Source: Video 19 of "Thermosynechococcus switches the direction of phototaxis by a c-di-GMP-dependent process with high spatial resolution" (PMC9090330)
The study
The authors film single cells of the thermophilic, rod-shaped cyanobacterium Thermosynechococcus vulcanus at 45°C, test how light colour, photoreceptors and the second messenger c-di-GMP affect their movement, and image their type IV pili (thin surface filaments).

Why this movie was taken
To see pili directly in live cells near the glass. The cells carry PilA1 S114C, a pilus subunit with an added cysteine, labelled with the green dye DyLight488 maleimide. A 488 nm laser enters from the side through a prism for total internal reflection fluorescence (TIRF), which excites dye close to the glass surface. Single greyscale panel; brighter means more dye signal. Area 39.0 × 29.3 µm (about 0.08 µm per pixel). The printed clock runs from 0.00 to 9.95, presumably seconds, over 200 frames (about 0.05 s apart; the methods state 0.1 s resolution). No separate light stimulus is stated for this movie.

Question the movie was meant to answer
Where does labelled pilus signal appear near the glass surface, and does it change over time?

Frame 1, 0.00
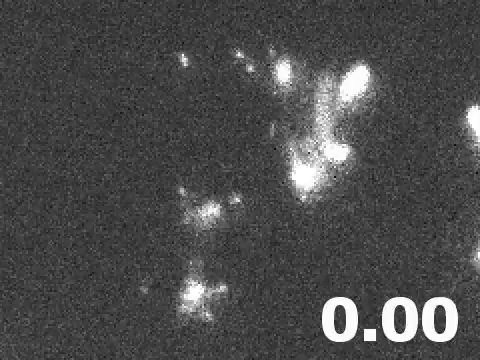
Thermosynechococcus crawls over surfaces with type IV pili, thin filaments of PilA1 subunits that work as grappling lines. In type IV pilus systems generally, a membrane motor extends the filament by adding subunits from the inner membrane, the tip sticks, and a retraction motor returns subunits to the membrane, pulling the cell along. In this rod, pili are known to emerge mainly at the poles, and a cell can move along its axis with one pole active, or sideways with pili extended asymmetrically from both poles at once (PMC12288463). Here dye on the added cysteine reports PilA1, and TIRF favours pilus material lying close to the glass, so the movie can test where pili reach the surface and whether they come and go within seconds.

At the start, PilA1 is concentrated in discrete patches. Two fuzzy patches in the lower left lie roughly 7 µm apart and could be the two poles of one rod, though the cell outline is unseen. The lower one bears short projections of 2–3 µm, probably pili or small bundles against the glass. Isolated spots nearby may be parts of filaments or shed pili. The saturated cluster, with a faint elongated band probably marking a cell body, is too bright to resolve filaments. One frame cannot show extension or retraction.

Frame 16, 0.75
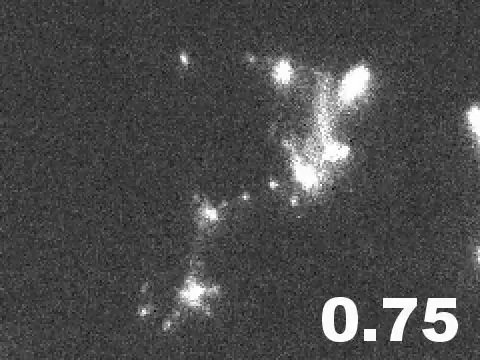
The cells are working their pili within fractions of a second, reeling some in while others reach the glass. From the upper patch of the presumed rod, a beaded line of PilA1 comes to stretch toward the bright cluster, but by new beads appearing, with none seen moving outward. The first bead slides inward by about 0.8 µm in 0.6 s; a second appears abruptly nearly 4 µm out by 0.40 and also draws in; a third appears beside the cluster, 5–6 µm out, by 0.70. Inward sliding near 1.5 µm per second fits retraction. The abrupt arrivals fit pili dipping into the thin TIRF layer better than growth along the glass, and the last may belong to the cluster. At the lower patch, new spots appear on one side while projections on the other dim and shorten.

Above, a beaded chain lines up with its bright patch, then its outer end draws in by about 1 µm and beads fade. This steady inward path fits retraction better than simple lifting from the glass. The isolated spot beyond it stays put, as expected of a shed or stuck fragment.

The main patches barely move, so any pulling force has not yet displaced a cell, perhaps because grip is weak or the poles oppose each other.

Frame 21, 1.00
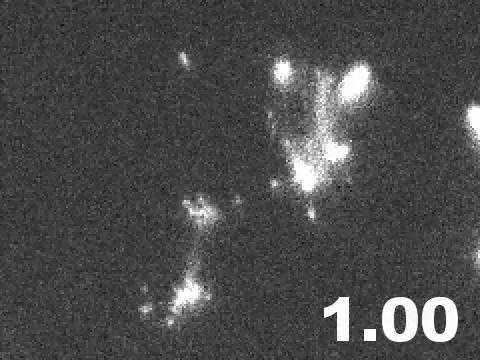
The presumed rod is reeling in one pilus while it begins to shift toward its opposite flank. The middle bead of the line from its upper pole slides steadily inward by roughly 0.6 µm and dims, about 2–3 µm per second, which fits retraction. The outermost spot stays put, so it is more likely stuck material or a pilus of the cluster.

The upper patch spreads away from this line into a knot of short projections, probably pili newly reaching the glass. Both patches shift to that side by roughly 0.3–0.5 µm, and the faint body signal between them follows by about 0.2 µm, so the rod itself is probably moving or rolling, not just redistributing PilA1. An anchored pilus under load would pull the pole toward it, so the retracting one is probably unattached. On the flank the rod approaches, the lower pole's bright outer spot hardly moves while the pole closes on it, as a gripping tip would do.

In the upper chain, the last bead vanishes, consistent with retraction finishing. Below the bright cluster, one spot is lost and another appears abruptly nearby, then holds still for about 0.15 s, perhaps a pilus touching down and sticking; no growth path is visible.

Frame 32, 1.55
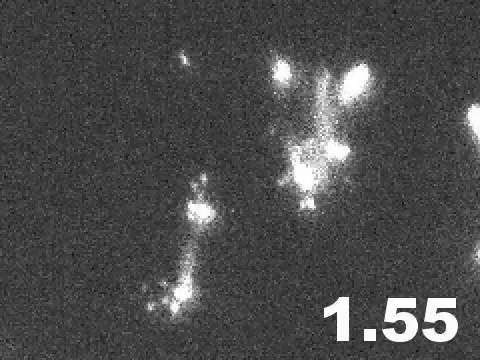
The presumed rod keeps sliding sideways while its pili run through rapid, independent cycles. Both poles and the body between them move a further 0.3–0.5 µm toward the flank that faces away from the cluster. The band joining the poles roughly doubles in brightness, strengthening the one-rod reading and suggesting that the body settles onto the glass. The lower pole's bright outlying spot holds until about 1.15, then slides inward by about 0.6 µm, so it may have pulled and then lost grip; a fainter spot beside it stays fixed. Rolling onto this flank could look similar.

At the upper pole, PilA1 appears abruptly 2.8 µm out by 1.10 and signal fills in toward the pole by 1.30, away from the other pole: an extended pilus touching down fits better than growth along the glass. The side bead draws in at about 2 µm per second until it nearly vanishes.

At the bright cluster, the lower spot slides inward by about 0.6 µm in 0.3 s, then slows as two short stubs sit side by side, suggesting retraction nearing completion or meeting resistance. The spot I called stuck or another pilus also moves into the cluster, so it probably belongs to one of the cluster's own pili. A projection from the patch above appears by 1.20, then shortens and fades by 1.55: probably a brief touchdown and retraction.

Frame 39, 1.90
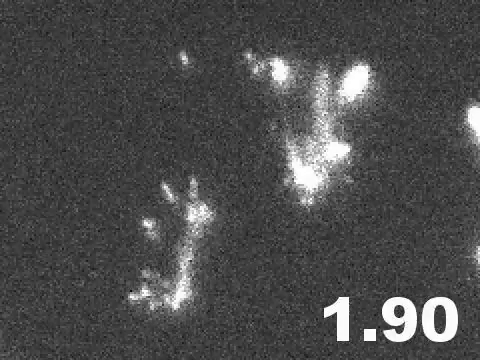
The presumed rod completes a sideways step of about 1 µm since 0.75, toward the flank where it is now deploying pili from both poles. Its poles and body move another 0.2–0.3 µm, and the body signal rises by half again while the neighbouring body's does not, so the rod probably settles along its length onto the glass. Traction or rolling toward that flank would both fit.

Beside the upper pole, a PilA1 spot appears about 3.6 µm out at 1.65 and becomes a streak nearly 2 µm long by 1.80, its outer end fixed while signal fills in toward the pole. That order suggests an already extended pilus touching down tip-first, then tightening or settling onto the glass, rather than growing there. The pole's other projection straightens, possibly under tension. Both end patches dim as the body brightens.

The lower pole's outermost signal jumps outward by roughly 1 µm between 1.65 and 1.80, then holds, probably another pilus landing. Spots between the poles at 1.85 also appear abruptly, with no traceable origin.

The patch above redeploys on its former side, reaching 2.7 µm. The cluster's stubs fade almost in place, so lifting from the glass now competes with my retraction reading. The cluster is not displaced.

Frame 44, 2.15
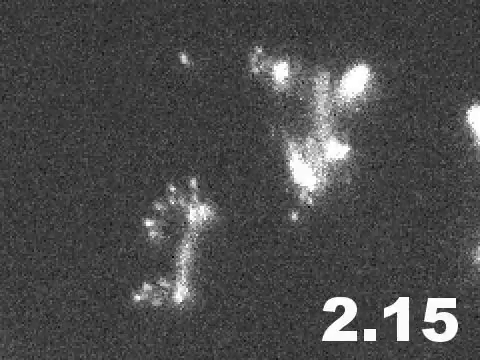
The presumed rod now has a fan of pili spread along one flank of its upper pole, with PilA1 spots arcing 2.5–4.3 µm out. The spots between the poles, which I could not trace, fit this fan: they hold nearly still while new beads appear beside them by 2.10–2.15 and faint signal runs back toward the pole.

Within the fan, the former streak breaks into spots and its outer end draws in about 0.6 µm, roughly 2–3 µm per second. The rod's sideways step has ended: its poles and body now move no more than about 0.1 µm along that direction, although more pili than before lie on this flank. This pilus therefore probably retracts unattached or slipping. The lower pole's outermost signal also draws in by about 0.5 µm, and its upper projection shortens after 2.05.

At the bright cluster, a spot appears abruptly at 2.00, nearly 4 µm from its centre, then stays put to 2.15, probably a tip landing and sticking. The chain on the patch above draws in by about 0.5 µm. No cell travels in this interval.

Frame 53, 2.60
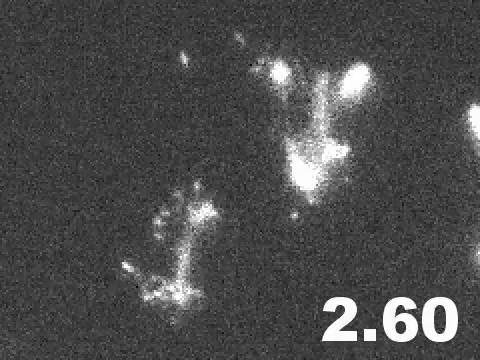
The cells keep landing long pili tip-first while reeling in those already deployed. At the presumed rod's lower pole, a PilA1 spot appears abruptly by 2.50, about 5 µm out; by 2.60 its outer end has barely moved, but signal runs back toward the pole. The patch above shows the same order: a spot 4.4 µm out by 2.40, a line linking it back at 2.50, then dimming and slight inward movement by 2.60. This repetition favours pili growing above the TIRF layer, then touching down and perhaps tightening onto the glass.

The upper pole's fan now draws in by roughly 0.5 µm, including the spots that had held nearly still, so several pili probably retract together. The pole does not advance toward them, again suggesting weak grip. The lower pole also shows new short projections on its opposite flank by 2.60, so deployment is not one-sided.

Below the bright cluster, the spot stays put for the whole interval without the cluster approaching, so a detached fragment is as likely as my anchored tip.

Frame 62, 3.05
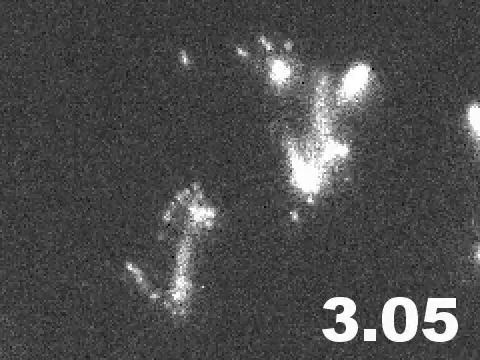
The presumed rod now keeps one long pilus on the glass at its lower pole while withdrawing much of the rest. The tip that landed by 2.50 slips inward by only about 0.3 µm, as PilA1 fills in along a nearly straight line 4–5 µm long running to the pole. This strengthens the tip-first landing reading and makes it the best candidate so far for an attached pilus, perhaps under light tension. The pole still does not move toward it, so traction is unproven. The short projections on the opposite flank vanish by about 2.75, by retraction or lifting.

The upper pole's fan tightens by up to 0.8 µm, continuing its probable group retraction.

The patch above loses its long line by 2.70, then redeploys: two projections appear by 2.90, a third by 3.00. The first two already draw in by 0.3–0.6 µm by 3.05, indicating very brief contacts.

Below the bright cluster, the fixed spot still favours a detached fragment, though a held tip remains possible.

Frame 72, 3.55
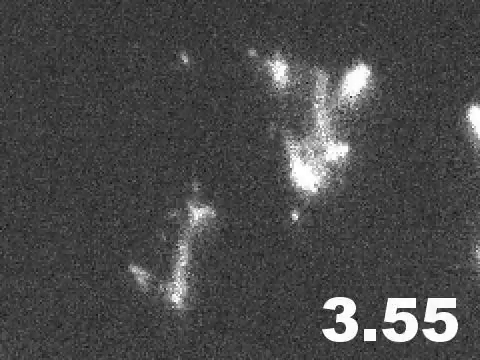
The cells are now in a mainly withdrawing phase, with little replacement. The patch above gives the cleanest evidence: its outermost PilA1 spot slides steadily toward the patch by roughly 0.8 µm in 0.5 s, while the middle projection draws in and merges by 3.55. The third fades, leaving lifting or retraction open. At the presumed rod's upper pole, the fan nearly disappears, leaving one short projection, but its spots move little after 3.20 and fade almost in place. Some pili there probably lifted from the thin TIRF layer, so my group-retraction account is incomplete. Bleaching may add to the dimming.

The lower pole's long pilus behaves differently: its tip shifts by only about 0.3 µm and has now held for about a second, while the stretch nearest the pole dims and the rest looks kinked, then broader. The tip probably sticks, but this shape suggests slack or partial lifting, weakening my reading of tension. The rod makes no clear advance toward it.

The spot below the bright cluster remains fixed.

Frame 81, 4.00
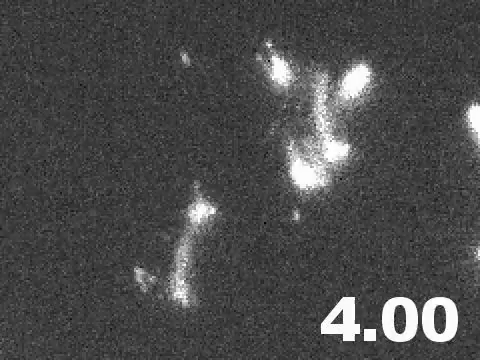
The presumed rod continues to withdraw its long pilus, but without hauling itself along. The pilus tip slips inward by about 0.4 µm and its signal collapses into a short, bent V, separated from the pole. A loaded line should straighten, so this pilus is probably slack, retracting without grip or partly lifted. The inner bead of the V stays fixed, so part of it may be stuck. The lower patch shifts by only about 0.2 µm away from it and gains signal on the opposite flank by 3.80; the body between the poles does not move, so this is more likely short pili or PilA1 redistributing at the pole than a pull on the rod.

At the upper pole, the fan's last side traces fade while the patch becomes brighter and more compact. PilA1 returning to the pole could explain this, as could the pole settling closer to the glass; bleaching alone could not. Its single short projection persists.

The patch above overlaps retraction with redeployment: its outer spot draws in by about 0.5 µm, roughly 1 µm per second, and a new spot appears about 2.3 µm out by 4.00. The spot below the bright cluster remains fixed.

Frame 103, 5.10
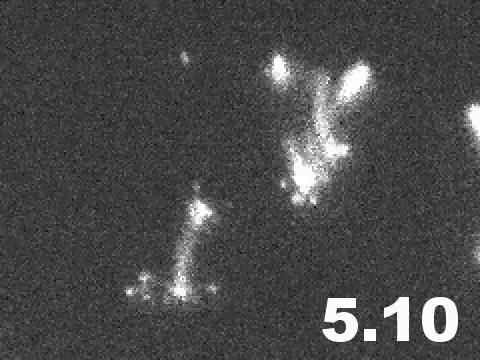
The bright cluster now appears to reel in a pilus that had been held at the glass. The spot below it, motionless for about 2 s, starts moving toward the cluster after 4.20 and covers roughly 1.2 µm by 5.10, between 1 and 2 µm per second. My detached-fragment reading now looks unlikely; a held tip that let go or slipped fits better, though a cluster pilus could have caught a loose fragment. The cluster does not advance, so this retraction moves pilus rather than cell. A second stub lands beside it by 4.75 and also draws in.

The presumed rod's lower pole cycles quickly: two PilA1 projections splay out about 2 µm by 4.35 and withdraw or lift by 4.75, then spots land on both flanks, about 4 µm out by 4.90 and 2.6 µm out on the other side by 5.10. Pulls in opposite directions could cancel, and the pole stays put. The slack pilus dims to a nearly fixed spot, probably still stuck.

The patch above loses its last projections by 4.55 and deploys no clear replacement.

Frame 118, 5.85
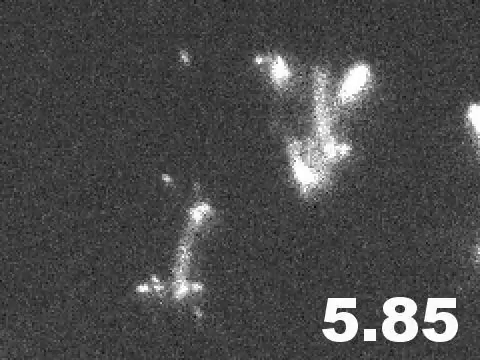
The presumed rod's lower pole is reeling in pili from both flanks at once. The PilA1 spots on one side slide inward by about 1.0 µm and the opposite spot by about 1.2 µm, all fairly steadily at roughly 1.5 µm per second. The pole stays put, so these tips are slipping or unattached; balanced pulling needs held tips, which weakens my earlier idea that opposing pulls cancel. The spot I called stuck probably belongs to the group now moving. A new spot lands about 2.2 µm away by 5.70, as retraction continues.

At the upper pole, a faint spot appears by 5.35, nearly 4 µm out, holds for about 0.4 s, then brightens and perhaps shifts slightly inward by 5.85. A tip touching down and settling closer to the glass would fit, though no link to the pole is visible.

The bright cluster's two stubs draw in and merge with it by about 5.60, probably completing their retraction. The patch above resumes deployment, with a projection reaching 1.7 µm by 5.85.

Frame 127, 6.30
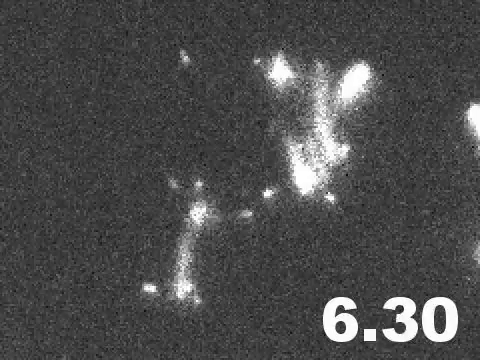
The rod and the bright cluster are now putting pili into the gap between them, and each appears to reel in its own. A PilA1 spot appears abruptly by 6.00, about 4 µm from the cluster's bright centre, brightens, and drifts roughly 0.3 µm toward it by 6.30. A second cluster spot lands by 6.10 and draws in faster, at about 1.5 µm per second. Between the cells, a spot landing by 6.15 instead shifts slightly toward the rod's upper pole, with faint signal appearing beside that pole. These opposite directions suggest separate owners, though the shifts are small.

The upper pole's other spot, which had held about 4 µm out, now slides in by roughly 0.7 µm at a steady 1.5 µm per second. That supports its being a pilus of this pole that briefly stuck. The lower pole keeps retracting: one stub merges by 6.00 and the opposite tip draws in by about 0.6 µm.

Neither pole follows its pili, and the rod's body holds still, so landing and retraction are not moving the cell now.

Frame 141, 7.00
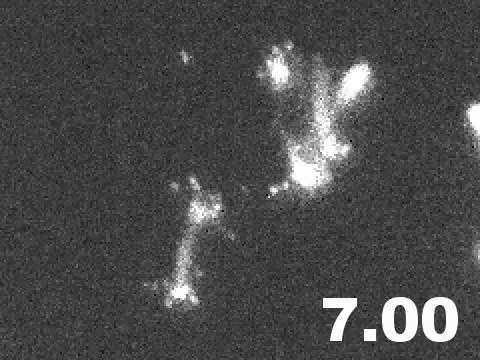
The cluster now reels in its pilus in the gap more slowly than most so far. The tip of this pilus creeps about 0.6 µm toward the cluster, under 1 µm per second, while a second PilA1 bead appears between tip and cluster by 6.55 and stays. Drag along the glass could slow it, but the cluster shows no advance; its bright end becomes more compact and draws slightly back. The faster spot below disappears by 6.55, by completed retraction or lifting.

Another gap spot lands by 6.40 and then holds in one place to 7.00 at nearly constant brightness, as a stuck tip would. At 6.65 it lines up with beads near both cells, so its owner is uncertain.

At the rod's lower pole, the bright tip dims by about a third between 6.40 and 6.55, perhaps partly lifting, but it stays visible and creeps inward by about 0.5 µm, so its retraction continues slowly. It separates by 7.00 from a faint fixed spot behind it, in the place where one stood at the start, probably a stuck fragment. Short projections splay from this pole by 6.90, probably new pili. The upper pole also broadens with short projections toward the gap, while its outermost spot has nearly stopped, perhaps re-stuck. Deployment resumes at both poles without travel.

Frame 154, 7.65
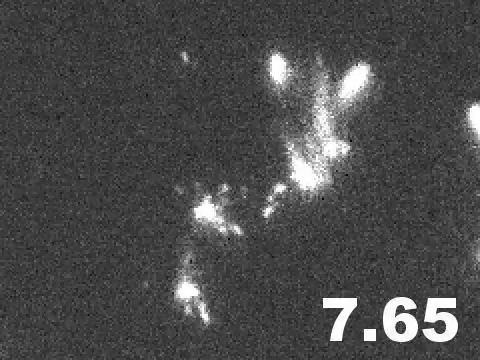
The presumed rod brings pili to the glass on its gap side and shifts that way. Both poles move by roughly 0.5 µm and the body between them by about 0.25 µm, so redistribution of PilA1 within the patches cannot explain it all; pulling or rolling toward this flank is more likely. The shift begins around 7.00–7.10, just after the upper pole's gap projection landed and before the last landings. That projection holds, then draws in by roughly 0.6 µm, so it slips in part. The gap spot that landed by 6.40 stays fixed as the pole approaches, as an anchored tip would, though no link to this pole is visible.

By 7.65 a streak from the upper pole reaches about 3 µm, too abruptly for growth along the glass, and the lower pole puts down two prongs, the longer nearly 3 µm. The body signal falls by more than half while both poles brighten, so bleaching cannot explain it; the rod probably raises its middle while its poles press closer to the glass.

The bright cluster lands a longer pilus, its tip about 5 µm out and bright by 7.45, beyond where the slow tip sat. Its beads then draw in together by about 0.4 µm, without the cluster advancing.

The patch above retracts its last projections by 7.55 and becomes compact.

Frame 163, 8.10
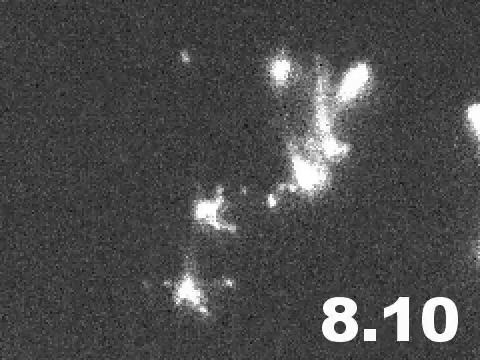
The cells are mostly reeling in the pili they have just laid down in the gap, at roughly 1–2 µm per second. The bright cluster's long pilus shortens: its tip draws in by about 0.9 µm, and its inner beads close up into an almost continuous link by 7.90–8.00. The cluster does not advance, so this tip probably slips rather than holds.

The presumed rod's lower pole loses its shorter prong by 7.80 while the longer one shortens steadily from about 3 to 2 µm. At 8.10 new PilA1 spots appear abruptly on both flanks, one about 3.5 µm out, so pili probably land before the previous one is fully withdrawn. The upper pole's streak retracts more slowly, by about 0.5 µm. The rod's shift toward the gap runs out: both poles continue until about 7.90 and then stop, while the body still creeps about 0.2 µm the same way. The end of the step while pili on this flank keep retracting suggests that they have lost grip. The fixed gap spot near the upper pole still holds.

The patch above dims and rounds while its neighbour stays bright, perhaps because its pole tilts away from the glass.

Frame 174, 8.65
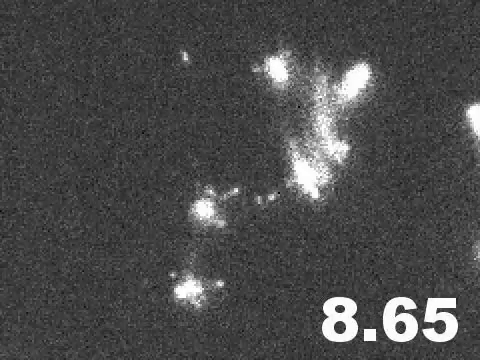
The cells keep swapping pili at the glass, and one long-held tip is now reeled in. The bright cluster's long pilus stops retracting smoothly: its bright tip draws in only about 0.3 µm by 8.30 and then stays in place, dimming but still visible at 8.65, while the inner link disappears. This favours a stalled tip that stays on the glass as the inner stretch lifts off. A new PilA1 spot lands beside it by 8.60, its owner uncertain.

At the presumed rod's upper pole, a line of signal forms by 8.20–8.25 out to the gap spot that had been fixed since about 6.35, roughly 3.3 µm away. From about 8.35 that end brightens and slides toward the pole by about 0.6 µm. So the spot was probably a tip of this pole that gripped for nearly 2 s, during which the rod stepped toward it; a pilus catching a loose fragment would look similar. The pole's older streak withdraws by about 1 µm, yet the pole signal shifts about 0.3 µm away, so neither pilus visibly hauls it now. At the lower pole, one flank spot draws in steadily at about 1.3 µm per second, while another on the opposite flank is replaced by a new landing at 8.55.

The patch above redeploys: a spot lands 2.4 µm out by 8.30 and soon draws in or fades, while a side projection persists.

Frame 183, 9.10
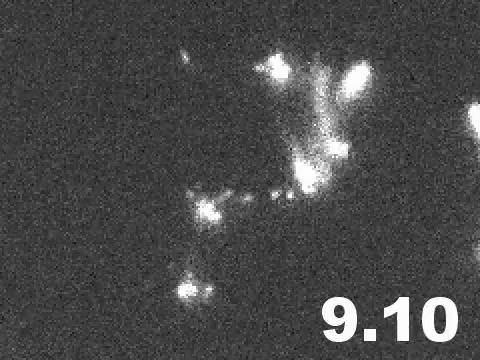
The presumed rod now claims one of the two gap spots, while the other is the tip the bright cluster's long pilus left on the glass. The nearer PilA1 spot slides steadily toward the rod's upper pole, about 0.8 µm at nearly 2 µm per second, so it is probably a pilus tip of that pole under retraction. The cluster's tip has held almost still since about 8.30; a second bead appears abruptly between it and the cluster by 9.10, which fits the lifted stretch of this pilus, or another one, settling back onto the glass.

The upper pole also reels in its shorter gap pilus by about 0.5 µm while landing a new one 2 µm out on its opposite flank by 8.95. The lower pole's flank spot draws in by about 0.9 µm, near 2 µm per second; the opposite spot fades by 8.80, by lifting or retraction.

The upper pole shifts about 0.3 µm toward the gap, but the body and lower pole do not follow, so PilA1 moving within the patch is a likelier cause than traction. The rod is not travelling in this interval.

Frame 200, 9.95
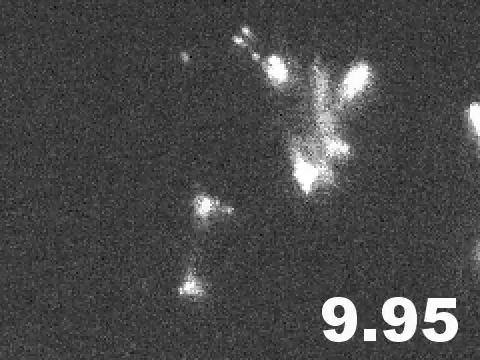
The patch above takes over as the most active site, laying pili on the glass while the gap empties. A PilA1 spot appears abruptly by 9.50, about 4.4 µm out, and nearly holds as a shorter projection lines up beneath it; a second spot lands beside it by 9.95. This repeats the tip-first landing pattern, though the patch does not follow.

The bright cluster's outer gap bead slides inward by about 0.3 µm, then vanishes by 9.40, too far out to have retracted smoothly; it probably lifted or let go. The inner stub merges by 9.65, probably completing retraction.

The presumed rod withdraws most projections as both poles dim, then lands a short gap pilus by 9.80. Its upper pole shifts about 0.5 µm, partly away from the gap, but the body does not follow, so PilA1 redistribution or rocking is likely.

After ten seconds, pili have landed and retracted repeatedly, and the rod has made only two short sideways steps, ending about 0.4 µm from where it began. The isolated spot beyond the patch and a faint one beside the lower pole keep their places apart from a shared drift of about 0.3 µm, supporting stuck fragments.

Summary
*Thermosynechococcus* extends PilA1 filaments from its poles, sticks them to surfaces and retracts them to pull itself along. Here the cells cycled many pili, and only the presumed rod moved appreciably, in two short sideways steps. Its poles lie about 7 µm apart and both deployed pili. Between 0.75 and 1.90 both poles and the body moved about 1 µm toward the flank where pili were landing, and the body signal rose fourfold as it probably settled onto the glass. At 2.15 the upper pole carried a fan along that flank; by 4.00 this had mostly retracted or lifted away. Between 7.00 and 7.90 the rod shifted back by about 0.5 µm toward the gap beside the bright cluster, as pili landed there and the body signal fell. Many pilus signals appeared abruptly 2–5 µm out, then filled in toward the pole (2.50–3.05), probably because filaments grew above the thin TIRF layer and landed tip-first. About four in five tracked spots then slid inward, typically at 1–1.5 µm per second, fitting retraction (5.10–5.85, 7.65–8.10); clear outward growth along the glass was not seen. Most of this sliding moved no cell, so much of it probably involved slipping or weak grip. By 9.95 the patch above had redeployed. The isolated spot beyond it stayed nearly fixed, probably a shed fragment.

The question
Labelled PilA1 appears in bright patches, probably cell poles or cell-associated clusters, and in beaded lines and spots reaching up to about 5 µm from them. It changes within tenths of a second. The frames at 0.00, 2.15, 4.00, 7.65 and 9.95 show different arrangements around the same patches, while the intervals 3.05–3.55 and 5.10–5.85 best show inward sliding. The movie answers where and whether clearly, but how only partly: TIRF cannot separate extension above the glass from landing, or bleaching from lifting when a spot fades in place. Polar origin is likely for the rod, since body signal joins its two patches clearly from about 1.55 to 7.30, but less certain in the cluster. With no stated light stimulus, nothing here ties pilus activity to phototaxis.

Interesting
The rod's steps run across its long axis and switch flank with its pili. *Thermosynechococcus vulcanus* is known to move this way, extending pili asymmetrically from both poles, which requires control within a single pole (PMC12288463). In the companion TIRF movie of a travelling cell (Video 20), both poles likewise carry pili mainly on the leading flank. Here rolling, or the body tilting on the glass, could look similar. Confidence is moderate; imaging the outline alongside pili, under sideways light from opposite directions, would test it.

The patch above moves about 0.5 µm toward its usual pilus side over ten seconds, whereas the isolated spot shows only about 0.3 µm of drift in another direction. Repeated weak pulls might add up, but tilting or PilA1 redistribution could explain it. Confidence is low; longer tracking with fixed beads and a retraction-motor mutant would help.

Some tips hold, then release. The spot below the cluster stays fixed for about 2 s, then slides inward after 4.20 without moving the cluster. A gap spot holds from 6.35 to about 8.30 while the rod steps toward it, then is linked to the upper pole and reeled in. Grip may limit travel more than retraction does. Confidence is moderate; changing the glass coating and measuring holding time and cell displacement would test this.

